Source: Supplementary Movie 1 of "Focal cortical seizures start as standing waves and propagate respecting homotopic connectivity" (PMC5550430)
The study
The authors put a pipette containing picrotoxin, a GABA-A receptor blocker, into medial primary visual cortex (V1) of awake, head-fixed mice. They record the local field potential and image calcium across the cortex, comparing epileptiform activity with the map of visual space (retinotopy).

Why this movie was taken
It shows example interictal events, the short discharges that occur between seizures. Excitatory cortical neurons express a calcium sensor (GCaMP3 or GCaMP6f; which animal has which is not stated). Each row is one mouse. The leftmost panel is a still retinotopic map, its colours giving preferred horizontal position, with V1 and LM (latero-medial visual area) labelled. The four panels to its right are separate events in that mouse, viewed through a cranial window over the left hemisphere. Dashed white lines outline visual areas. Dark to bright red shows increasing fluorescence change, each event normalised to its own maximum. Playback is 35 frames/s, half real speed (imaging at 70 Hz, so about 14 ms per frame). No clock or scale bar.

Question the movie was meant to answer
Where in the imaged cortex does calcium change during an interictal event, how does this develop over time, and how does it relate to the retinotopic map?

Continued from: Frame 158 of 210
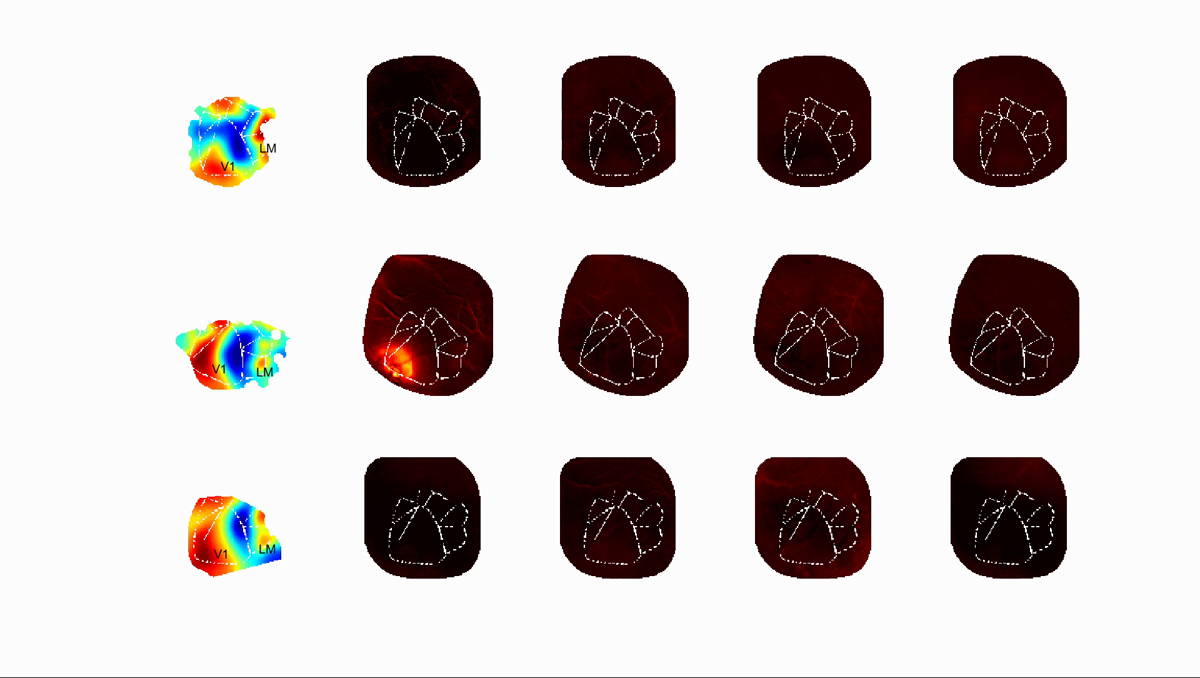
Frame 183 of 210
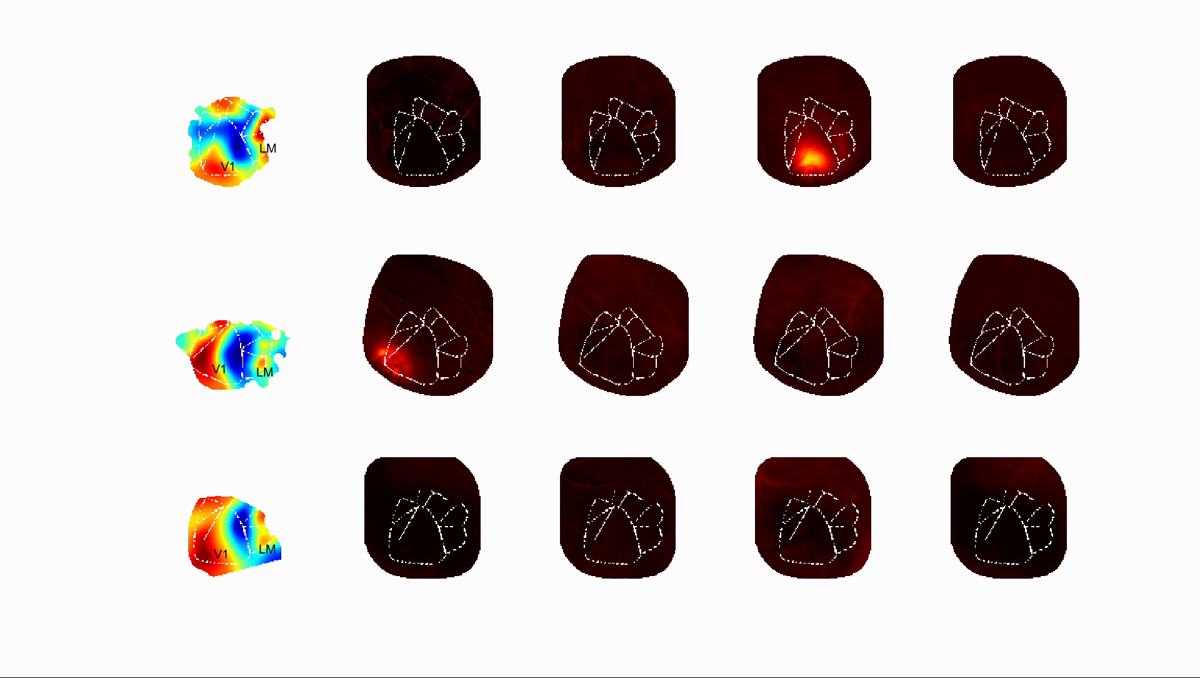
The disinhibited patch in the first mouse has now fired again. In event three, intense calcium appears in posterior-medial V1 within 57 ms or less, at the same site as its first discharge about 1.6 s earlier. It erupts from cortex that was at or below baseline, so that dim phase, whether blood absorption or reduced firing, does not prevent recurrent excitation from running away. The longer gap than in the second mouse fits a variable trigger acting on a network that has recovered. The signal also glows weakly toward lateral areas, but a separate LM patch is not yet clear.

In the second mouse's event one, the repeat discharge reaches the display ceiling within about 60 ms, then fades to about a third over roughly 0.25 s, much like the first. This suggests the same neurons are recruited and recover similarly. The repeat also follows the first in space: the active patch widens medially as it grows, and the last bright signal draws back to the same spot at V1's medial corner. That reproducibility fits neurons there holding a larger calcium load or firing longest, although vessel movement, which also repeats, could add to it. The other ten events stay quiet.

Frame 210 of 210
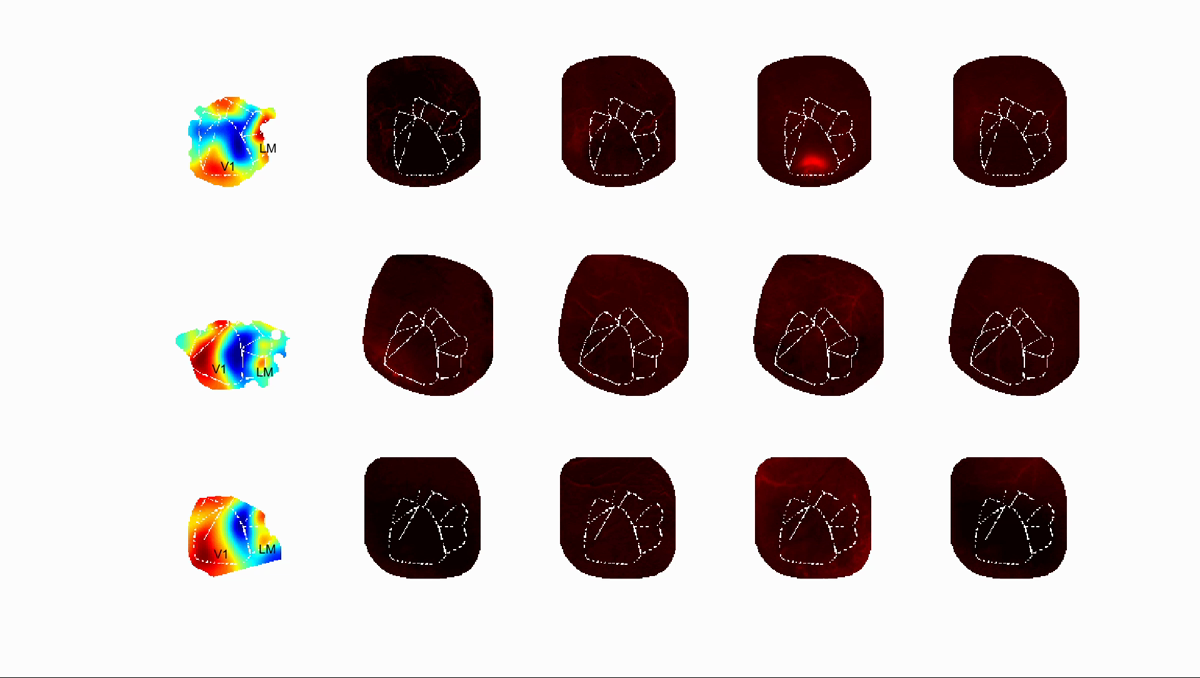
The first mouse's disinhibited patch completes its second discharge in event three, and LM responds again. V1 calcium reaches the display ceiling within about 60 ms, while a weaker patch in LM glows across dimmer cortex near the V1-LM border. LM then fades over roughly 0.2 s as the V1 core shrinks to a dim remnant at the focus. This repeat strengthens the case for V1 axons driving LM at a roughly matched map position, with LM following rather than sustaining the discharge. Fast recruitment and slow fade again fit brief synchronous firing followed by calcium clearance and GCaMP unbinding.

The second mouse's event one returns nearly to background, and the other ten events stay quiet. Across the movie, discharges stay anchored to each mouse's V1 focus, with no front sweeping the cortex. A distant LM response accompanied the first discharges in all three mice, strong in the first, weak in the third and weakest in the second, so the projection appears general while its strength varies.

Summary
Excitatory V1 neurons recruit one another through recurrent synapses, normally restrained by GABA-A inhibition. With picrotoxin in medial V1, a local patch can discharge as a unit. The cortex stays quiet for about 0.97 s. Calcium then rises abruptly at a fixed medial or posterior-medial V1 focus, first in mouse one and within 15–30 ms in the others (0.97–1.03 s). The discharge peaks by about 1.1 s, without a front sweeping the cortex. A separate, weaker response appears in LM in all three mice: about 40–55% of the display range in mouse one, 13–17% in mouse three and 8–10% in mouse two. It probably arrives through V1 axons and fades in place with V1. Calcium in the focus falls over roughly 0.5–0.9 s, reflecting clearance and sensor decay after spiking slows or stops. Some cortex then dips below baseline, perhaps from blood absorption or reduced firing. The same focus fires again by 2.24 s in mouse two's event one and by 2.6 s in mouse one's event three. The other ten events show no second discharge.

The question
Calcium rises most strongly at one V1 site per mouse, repeats there across events, grows largely in place and fades in place (frames 69–112). In mouse two it also crosses V1's medial border. The foci lie at the medial extreme of V1's horizontal map in mice two and three, and somewhat short of it in mouse one. From frames 70–74, LM responds too, across dimmer cortex near the V1-LM border, on the side of LM whose map has turned back towards the focus's position. In mouse one the two map positions nearly match, and LM follows surrounding V1 within one frame. This favours a retinotopically organised projection over purely contiguous spread. The evidence is strong in mouse one (repeated between 183 and 210). It is weaker in mouse three, where the LM lobe merges with V1's glow, and in mouse two, where vessel movement interferes, especially in event one. Seizures in the paper's second movie, with matching maps and windows, light the same LM sites. The movie cannot establish that V1 drives LM.

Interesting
The same focus can fire again after about 1.2 s (mouse two) or 1.6 s (mouse one), in the latter from cortex at or below baseline. This suggests recovery followed by a variable trigger. I am confident of the repeats, but not of the mechanism. Many inter-event intervals, or brief optogenetic stimulation at set delays with and without GABA-B block, would test it.

V1 dips below baseline after discharge. The dip spans most of the window in mouse one's event one and mouse three's events one and four, but stays mainly over V1 and neighbouring visual areas including LM in several others. Blood absorption is likely, with moderate confidence, because the dip is slow and in some events ignores area borders; reduced firing could contribute where it follows the discharge. Haemodynamic correction with a calcium-insensitive reference wavelength, plus spike recording in the surround, would separate them.

LM's response is far weaker in mice two and three than in mouse one. Projection strength, focus position, scattered light or normalisation to a larger V1 peak could explain this; confidence is low. Unclipped, motion-corrected imaging with electrodes at the focus and the matched LM site would show whether LM spikes, and how long after V1.

